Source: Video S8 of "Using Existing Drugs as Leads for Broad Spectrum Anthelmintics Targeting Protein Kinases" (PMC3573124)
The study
The authors classify protein kinases across nematode species, match them to compounds in DrugBank known to bind related kinases, and test such compounds on the free-living worm C. elegans and on parasitic nematodes, including Haemonchus contortus, a blood-feeding parasite.

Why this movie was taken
It is one of the example videos of the H. contortus larval development assay; Video S5 is the untreated-type control, and this one shows larvae exposed to compound 8 (HA1077, similar to DrugBank DB04707), a kinase inhibitor whose listed targets include PKA and Rho-associated kinase. The selected videos were taken at 20 µM, the highest of five doses. Wells were set up with 20 first-stage (L1) larvae in 50 µl nematode medium with fecal slurry, so debris may be present. There is a single view: a bright round field on black, with no fluorescent marker and no label. Larvae were inspected by eye 72 h after treatment, but the age at filming, frame interval and scale are not stated.

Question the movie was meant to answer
How do H. contortus larvae look and move in the presence of compound 8?

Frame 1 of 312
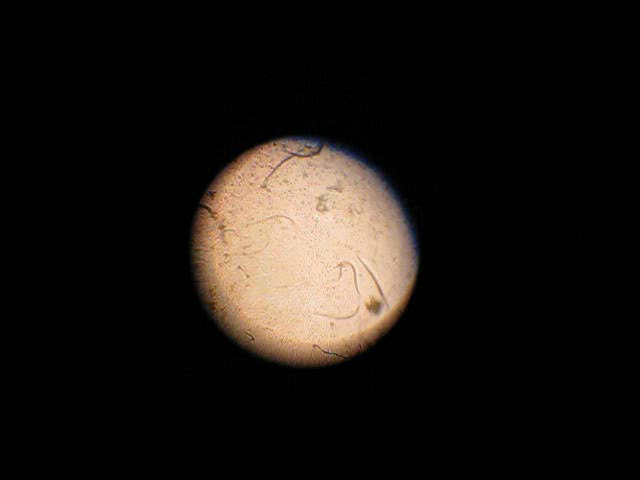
Haemonchus contortus larvae live free in dung before they infect a ruminant: L1s feed on bacteria, grow and moult through L2 to the infective L3. Each larva is a pressurised tube, with longitudinal body-wall muscles pulling against internal fluid and a flexible cuticle. In nematodes generally, motor neurons contract the dorsal and ventral muscles alternately, sending bends along the body.

Compound 8 (HA1077) could disturb this system through Rho-kinase, which regulates actomyosin contraction and cell shape, or through PKA, which modulates neuromuscular signalling in C. elegans. Which target matters here is not something the movie can settle; it tests whether exposed larvae still develop and move.

Several long, slender larvae with tapered ends and intact outlines lie among particles of the fecal slurry. One beside the debris clump is nearly straight, while its neighbours hold broad, smooth bends, so the larvae are not all locked in one rigid or tightly coiled posture. The palest bodies may be out of focus, less filled with gut contents, or possibly empty cuticles. Such curves fit either paused swimming or a flaccid, paralysed body, so a single frame cannot show whether they are alive. Without a scale, their stage also remains uncertain.

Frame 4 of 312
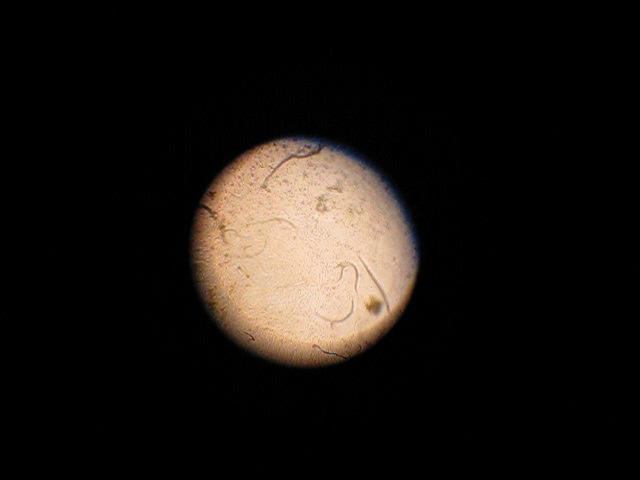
The larvae are alive, and their body-wall muscles are bending them actively despite compound 8. The larva below the debris clump curls progressively from a shallow J into a deeper C, while the nearly straight one beside the clump gains a bend at its end nearest the rim. The hooked larva reshapes its free end, and the one at the opposite rim reworks its broad arc. The clump stays in place and each body changes differently, so fluid flow is an unlikely cause. The flaccid, paralysed state I left open does not fit these larvae.

Bending of this kind needs muscle shortening on one side and relaxation on the other, so motor output and contraction probably still work, though subtler slowing cannot be judged without a frame interval. Two of the pale bodies also change curvature, so I would now call them live larvae rather than empty cuticles. The thin hooked mark and the kinked mark near the rim below the larvae are not animals: the same two marks sit in the same places in the control movie, so they are dirt in the optics and say nothing about survival.

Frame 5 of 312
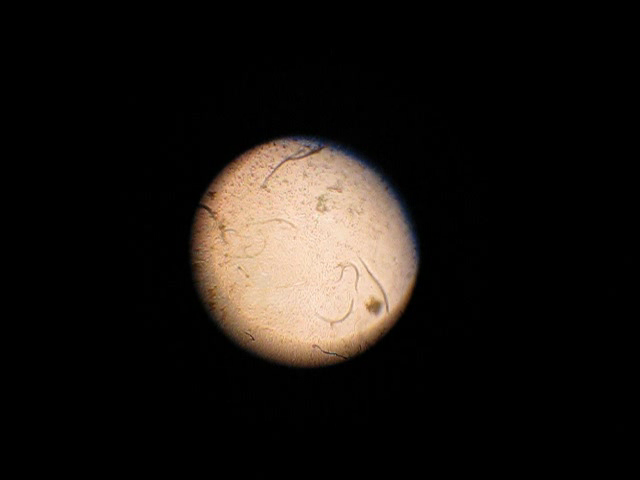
The larvae keep bending under compound 8, each at its own pace. The one beside the debris clump deepens the bend in its rim-side half and swings that tip slightly toward the clump, while its opposite end hardly shifts. A local bend like this probably comes from body-wall muscle shortening on the concave side, so this larva can still contract part of its body at a time. The C-shaped and hooked larvae nearly hold their postures, which over one frame step could be a brief pause or slow movement.

At the opposite rim, the dark body opens into a clearer fork, suggesting two overlapping larvae that are sliding apart rather than the single larva I described. The pale larva in the group near the other edge shows more of its loop, but picture detail sharpens across the whole field at this step, so no contraction can be read from that. This step shows continued activity but does not reveal whether the drug slows it.

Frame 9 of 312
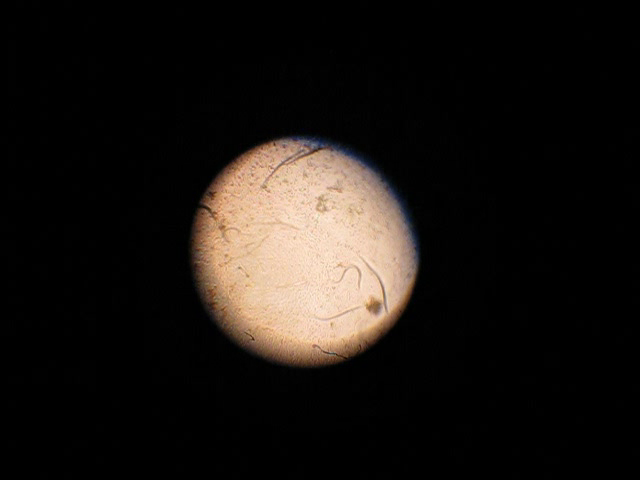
The C-shaped larva now releases its bend, so under compound 8 its body wall can let go of a curve as well as form one. It had curled into the C and then nearly stopped; now it steadily unrolls toward straight, its free half swinging out until the tip reaches the edge of the debris clump. That earlier hold was therefore a brief pause, probably the turning point of a stroke. Muscle on the concave side must lengthen, while opposing muscle contraction, elastic recoil of the pressurised cuticle, or both straighten the body.

A pale looped larva also opens out, while the larva beside the clump bows further and the hooked one rounds its arch. These opposite changes again point to self-driven movement. The forked pair now shows two separate, nearly parallel outlines, strengthening the two-larvae reading. The larvae flex without clearly travelling, but this is too short a stretch to call that a drug effect.

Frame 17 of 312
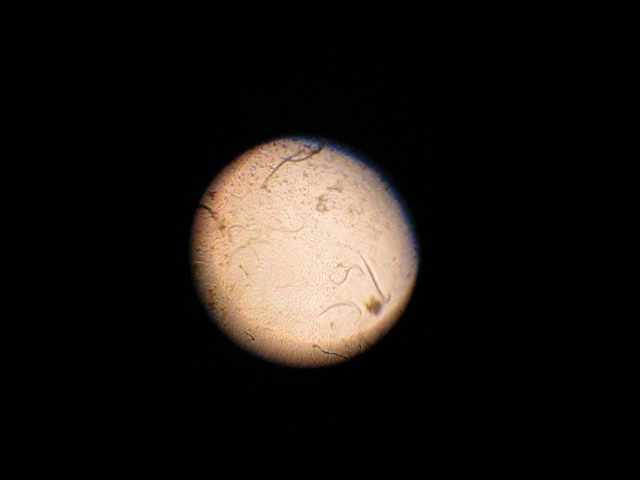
The larvae now bend to both sides, so under compound 8 opposing body-wall muscles appear able to take turns. The larva below the debris clump passes through a shallow S and then bows into an arch opposite to its earlier C. I had left elastic recoil as a possible cause of its unrolling; recoil alone should stop near straight, so this overshoot favours active contraction of the opposing muscle.

The larva beside the clump straightens its midbody first, and only then does its rim-side tip hook back sharply, against the old bend. That order suggests a bend passing along the body, though a separate tip flexion is possible. The hooked larva holds two opposite curves at once as its slender end appears in a loop, probably rising into focus, which points to local muscle control. The pale larvae also reshape, and the forked pair bows apart. Most still flex in place with little net travel.

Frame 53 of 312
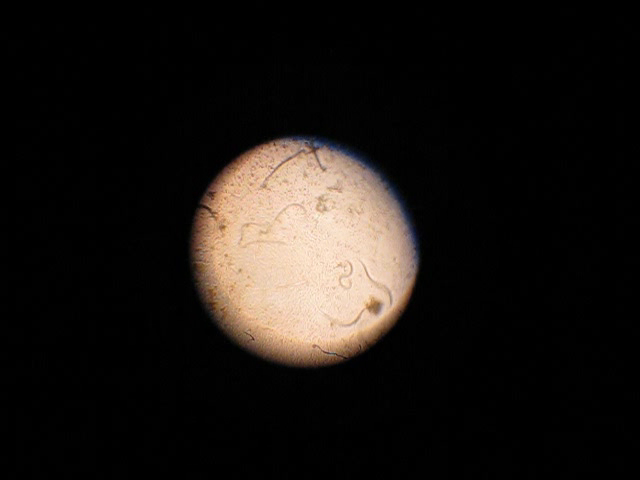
Under compound 8, the larvae's motor system repeats whole strokes. The larva below the clump flips from its arch into a trough, flattens, then forms the trough again. This recurrence, more than the single overshoot, suggests a working alternating pattern of muscle activation.

Strong bends also form and release: the larva beside the clump stays straight at first, folds into a hairpin, then opens into an S, while the hooked one winds into a tight coil and later unwinds. In C. elegans, body-wall muscle is striated and controlled mainly through calcium and troponin, whereas Rho-kinase is best known in embryonic elongation and non-striated contractile tissue. Vigorous bending therefore need not mean the drug misses its target.

One dark larva of the rim pair barely moves while its apparent partner loops and swings inward, so activity is uneven. The pale larvae sweep around a nearly fixed junction; entanglement or attached debris could limit travel there, independent of any drug effect.

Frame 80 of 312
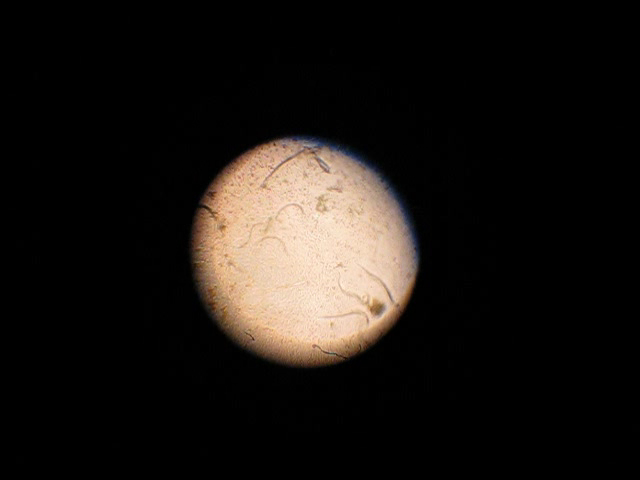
At least one larva now travels under compound 8, which corrects my picture of flexing in place. The hooked larva first uncoils beside its debris speck, then advances in an S-shape until its leading end reaches the clump and curls into a small loop. Its trailing end follows off the speck, so this is displacement of the whole body, probably from bends pushing against the fluid and nearby particles.

The larva below the clump goes from trough to arch, back to trough and to arch again, each full cycle taking roughly 20 frames. This rhythm strengthens the case for functioning motor circuits; without a frame interval, its rate cannot be compared with the control's. The larva beside the clump folds into a deep C and then almost straightens, out of step with its neighbours.

The lower pale larva reverses its bend while the upper one largely keeps its arch. At the opposite rim, the smaller dark body folds into a narrow loop beside its nearly still partner.

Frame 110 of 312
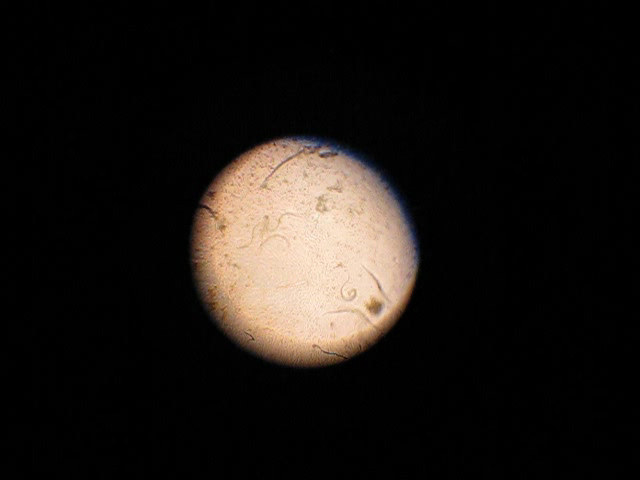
Bending waves now run along the larvae under compound 8, the pattern expected when neighbouring body-wall muscles are recruited in sequence. The upper pale larva shows this best: its crest moves from the tangled junction toward its free end, a trough follows, and a new crest forms near the junction. A whole body flexing at once would not produce this order. The lower pale larva swings from arch to deep trough and back, so the tangle still limits its travel more than its strokes.

The hooked larva does not keep advancing; it withdraws from the clump, winds into a spiral and holds it for about half the interval. Coiling could be a reversal, a turn or disturbed motor control, and this larva uncoiled earlier, so it need not be locked.

The larva beside the clump folds so tightly that its two halves lie almost together, then opens again. The smaller rim larva unfolds, straightens and refolds beside its nearly still partner, which might be sick, dead or merely resting.

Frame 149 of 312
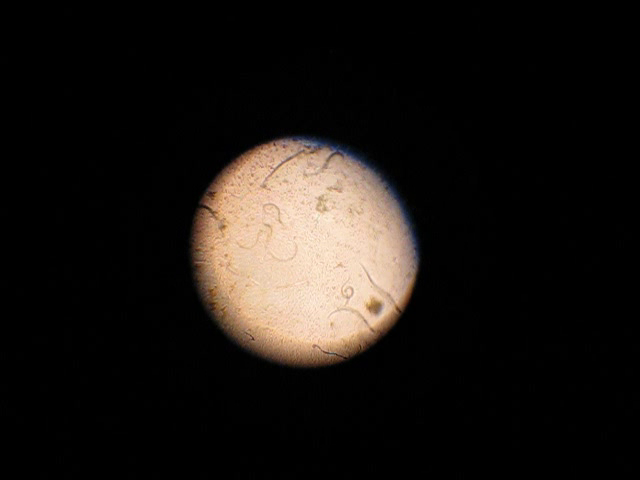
The pale larvae free themselves from one another, so entanglement, not lost motor drive, probably held them in place. The upper one folds back into a tight U, its end at the junction comes away, and it then lies apart as a separate hook. This weakens the idea that shared debris glued it there. The lower pale larva flattens its arch and passes into a deep trough.

Activity also comes in bouts. The smaller rim larva stays folded for most of the interval, then abruptly opens through a ring into a long S reaching inward, while its partner remains still. In C. elegans, larvae also switch abruptly between active and quiet states, and PKA signalling stabilises the active one [PMC3699835], so stillness alone is not drug paralysis. The larva below the clump keeps a steady rhythm, now about 16–20 frames per stroke cycle.

The spiralled larva stays coiled almost throughout and only releases one end late. That could be sustained contraction on one side or a resting posture.

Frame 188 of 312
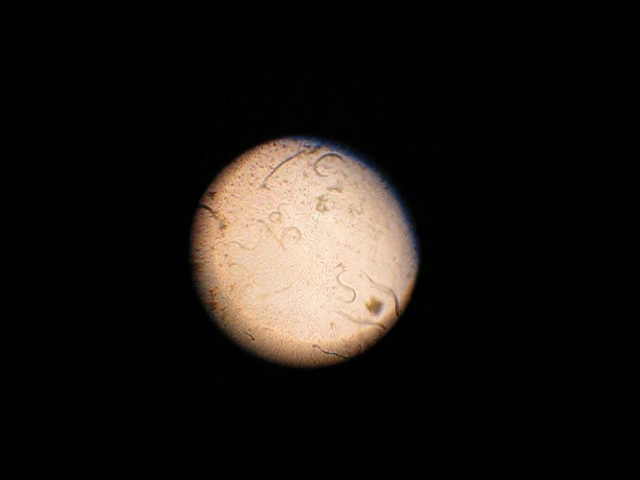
The spiralled larva lets go of its coil, so its one-sided contraction was reversible and not a fixed spasm. The loop stays tight at first, then widens as both ends come free; the body opens into an S, and one end reaches the small debris speck. The coil was therefore probably a long pause or turning posture, though a lingering drug effect on relaxation cannot be excluded.

Rhythmic bending is now shared by several larvae under compound 8, but at different rates. The one beside the clump alternates bends toward and away from it every 17–19 frames, while the larva below the clump takes about 20–28. The smaller rim larva folds, straightens and folds again, about 28 frames from fold to fold. Each larva therefore seems to set its own motor rhythm.

The upper pale larva instead tightens gradually into a ring, and the lower one goes from trough to arch to curl. A third pale body straightens and draws away from the junction, supporting simple entanglement. A very faint, straight body that had lain still also bends and slides slightly, perhaps a deeper larva moving or one pushed by a neighbour. The still rim larva does not move.

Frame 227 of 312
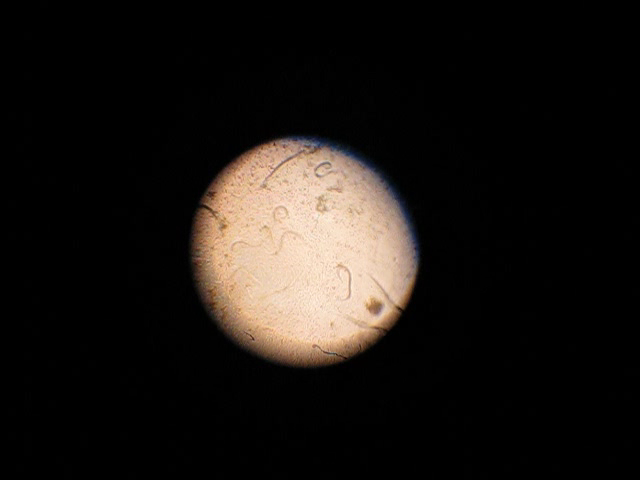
The larvae's motor rhythm proves adjustable under compound 8. The larva beside the clump completes another cycle of about 19 frames, then skips the strong outward bend that is due next and lies almost straight. The larva below it does not pause with it: it reverses from an arch into a shallow trough after about 21 frames. The smaller rim larva opens completely, stays extended, then refolds into a ring, taking about 30 frames again. A shared current should have slowed neighbours together, so each larva's own motor state is the likelier control.

The formerly spiralled larva slides one end past the debris speck and hooks it back around, while its other end hardly shifts. This resembles head probing, though the head cannot be identified. It also shows no lasting stiffness after coiling.

The upper pale larva's curl opens at one end and re-forms at the other, while the lower holds its curl, then relaxes quickly into an S. A very faint larva nearer the rim, probably out of focus, loops and then opens into an arch. The still rim larva remains unmoving.

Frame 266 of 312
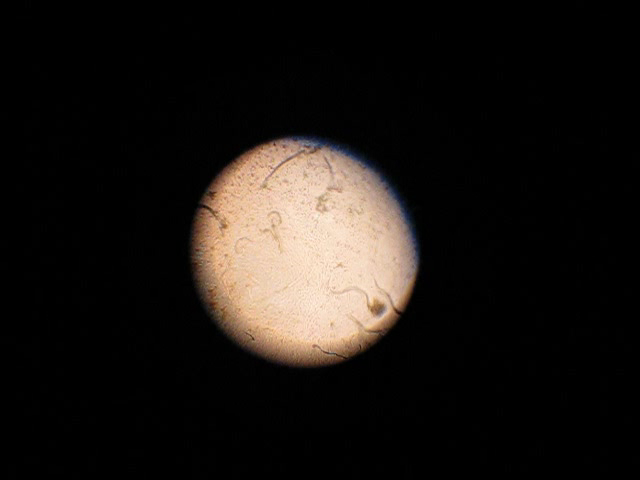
The roaming larva makes a second trip to the clump under compound 8, so its earlier advance was not a one-off. It unhooks from the debris speck, opens into an arch, then carries its whole body across until its leading end touches the clump and the rest trails in an S. The trailing end tapers to a fine point, suggesting a tail. If so, my "head probing" at the speck was probably tail movement, and the head now leads, although backward travel is still possible. Fecal particles carry bacteria that young larvae eat, but feeding cannot be seen here.

The larva beside the clump resumes bending, now about every 15–17 frames and so slightly faster than its earlier 17–19, while the one below holds an arch and reverses only once. Both have slid toward the rim since the early frames, so their strokes produce slow travel as well as flexing.

The smaller rim larva uncurls and stays mostly extended. The lower pale larva folds tightly against the junction, and the upper keeps its curl until it opens late. The still rim larva remains unmoving.

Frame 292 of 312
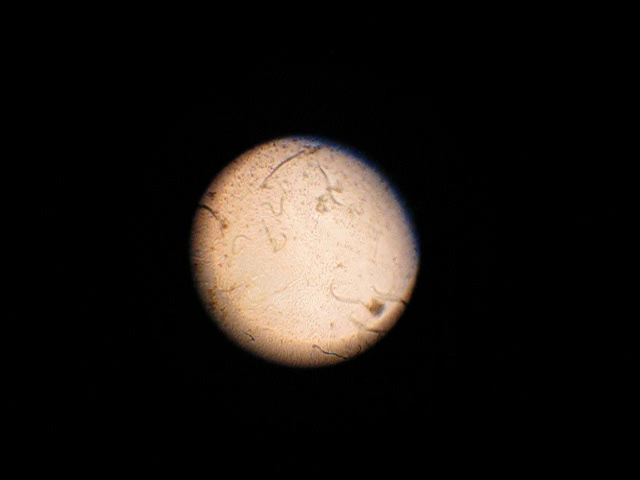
The larvae keep working as independent oscillators under compound 8. The one beside the clump bends sharply, recovers its shallow S and bends again in about 16 frames, keeping its quicker pace. The one below rises from a trough into an arch and sinks back into a trough over about 30. Each rhythm apparently depends on the larva's own motor state, not on a shared current.

The roaming larva stops travelling: its leading end stays against the clump while the crest behind it slowly flattens and its presumed tail curves into a hook. It may be pausing at a food source or held by debris; feeding cannot be seen.

The ring-shaped pale larva unrolls into an open trough, and its folded neighbour loosens into a U, leaving a clear gap between them. Their contact was therefore reversible and neither fold was a fixed spasm. The smaller rim larva curls into a C, then extends past nearby debris. Its partner remains unmoving, so activity stays uneven.

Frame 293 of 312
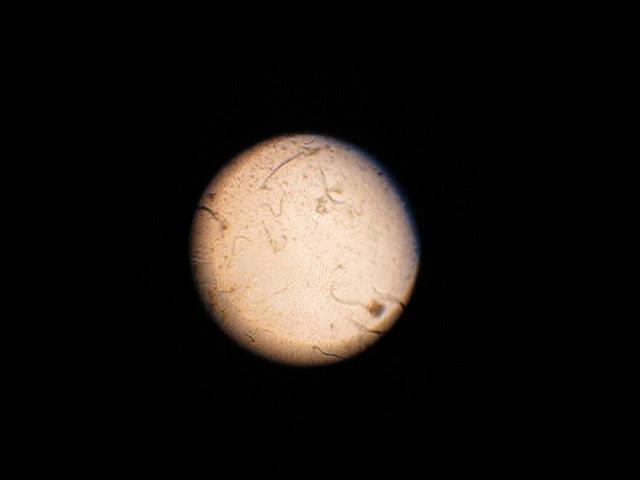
The smaller rim larva turns its extended posture into a bend under compound 8, so straightening left it ready to contract again. The half lying past the nearby debris curves more deeply and its tip swings up slightly, while the other half stays fairly straight. This probably reflects local shortening of body-wall muscle on the concave side, perhaps the start of a new stroke, although one frame step cannot show whether the bend will travel.

The roaming larva keeps its end against the clump and its presumed tail hooked, and the two open pale larvae largely hold their curves. Over so short a step these are pauses or slow phases, not evidence of paralysis. The smaller rim larva's partner remains still. The edge of the view shifts, and the short curved mark it uncovers beyond that partner also appears in another movie of the series, so it is probably dirt in the optics rather than a larva swimming in.

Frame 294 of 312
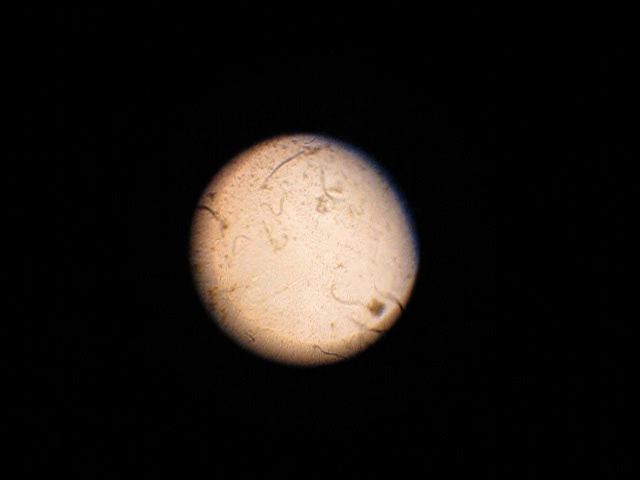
The smaller rim larva carries the same bend further under compound 8, so what began in the last step was the start of a stroke, not a flicker in posture. Its tip rises again toward the nearby debris and the curve at its midbody sharpens, while the half on the far side of that bend stays nearly straight. Body-wall muscle on the concave side is probably still shortening there, with the opposing muscle lengthening. The bend has deepened roughly in place, so it does not yet show a wave passing along the body.

The larva beside the clump also seems to bow its rim-side half a little more, and the one below flattens its trough slightly; both fit slow phases of strokes already described. The roaming larva and the two pale larvae hold their curves, and the still rim larva remains unmoving. Activity therefore stays local and uneven, with nothing new about a drug effect.

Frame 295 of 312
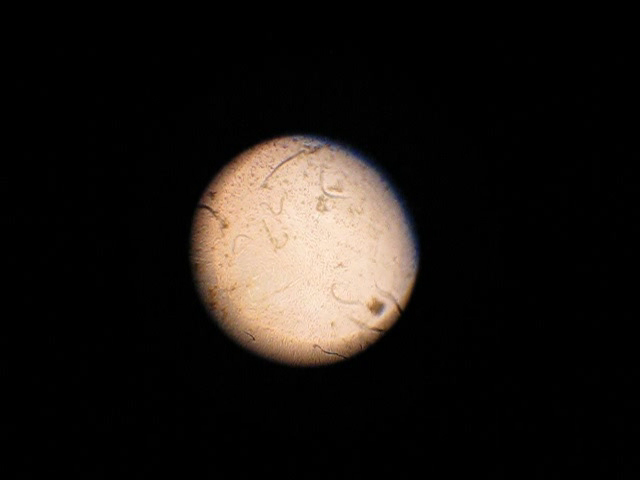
The smaller rim larva completes more of its stroke under compound 8, folding from a shallow bend into a nearly right-angled one. Its two halves now meet in a smooth, rounded curve beneath the nearby debris, and its tapered tip lifts further while becoming sharper, so that end has probably also moved into focus. Over three steps the bend has deepened in one direction, which fits sustained shortening of concave-side muscle with the opposite side letting out. Rounding of the curve could mean that neighbouring muscle is being recruited, but the crest stays near the midbody, so a travelling wave is still not shown.

The larva beside the clump swings its free end out and sharpens its S, while the one below barely changes, again moving independently. The roaming larva and pale larvae almost hold their postures, and the smaller rim larva's partner stays still.

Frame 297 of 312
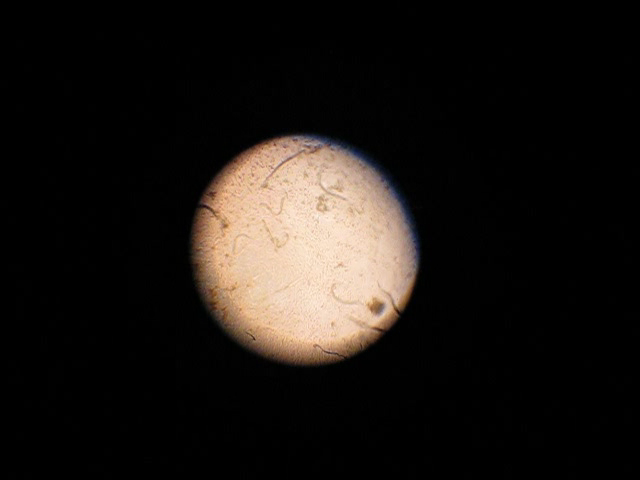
The smaller rim larva now passes its bend along the body under compound 8, supplying the travelling wave I could not show in the last steps. The rounded corner at its midbody shifts toward the rim-side end: that half first bows over, then the crest settles higher along it while the half below the debris straightens and its tip drops. Muscle that had held the midbody bend is probably relaxing as the neighbouring stretch shortens, the sequential recruitment seen earlier in the upper pale larva. A simple release would have opened the corner without moving it, although the rim-side end is poorly focused and tilting could exaggerate the shift.

The larva beside the clump also reshapes its S, with its free end straightening while the part nearest the clump steepens. The roaming larva stays pressed against the clump and the two open pale larvae hold their curves. The smaller rim larva's partner remains unmoving.

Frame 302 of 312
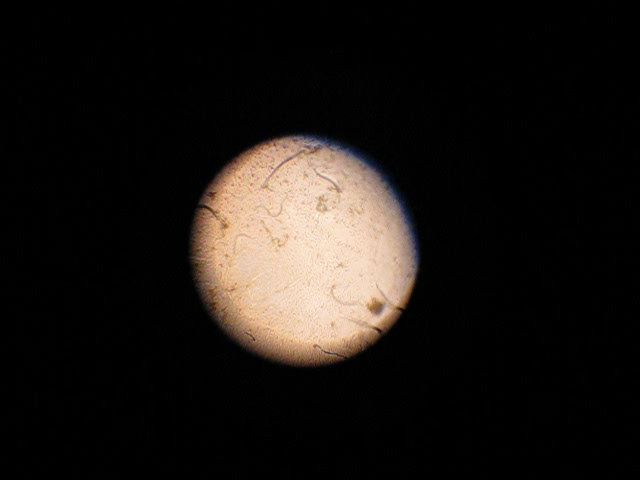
The smaller rim larva reverses its stroke under compound 8, replacing the old bend with an opposite one within about three frames. The midbody opens until the larva lies almost straight; then its free half curls the other way, sweeping past the nearby debris toward the particles beneath. That new curve tightens while a remnant of the old one persists near the rim-side end, leaving an S. This strengthens the travelling-wave reading: muscle at the free end is probably starting the next half-cycle before the previous wave has left the body. In C. elegans, forward waves start at the head, so the free end could be the head, though backward movement would reverse that.

The upper pale larva also gains a second, opposite curve at one end, and the U-shaped one tightens its hook. The larva beside the clump flattens its S as its free end straightens. The roaming larva holds its posture, and the smaller rim larva's partner remains still.

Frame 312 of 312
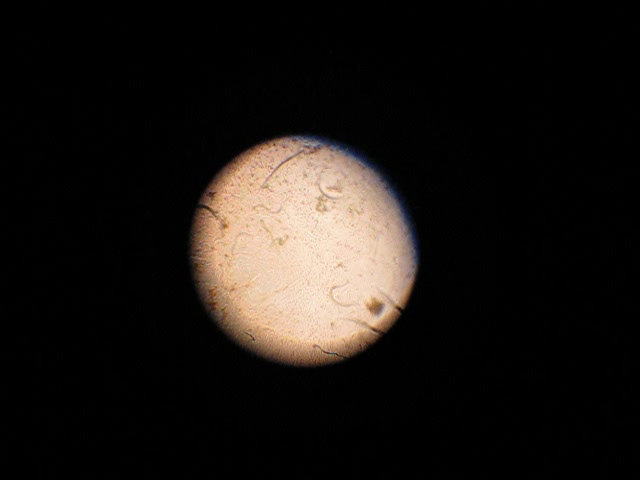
The smaller rim larva completes a full stroke cycle under compound 8. Its body first holds an arch, then swings past the nearby debris within a few frames and deepens into a smooth C wrapped beneath it, close to the fold it held about 17 frames earlier. Return to that bend through its opposite implies repeated alternation of opposing body-wall muscles. This cycle is clearly shorter than the 28–30 frames it took earlier, so the rhythm varies within one larva and it has sped up, not tired.

The roaming larva deepens its hook while its other end stays at the clump, so it has paused its travel but not its muscle activity. The larva beside the clump flattens its S, the one below rises into a shallow arch, and the upper pale larva flattens slightly. The smaller rim larva's partner remains unmoving.

The movie therefore ends with several larvae still motile. It rules out complete paralysis of these larvae, but says nothing about impaired development.

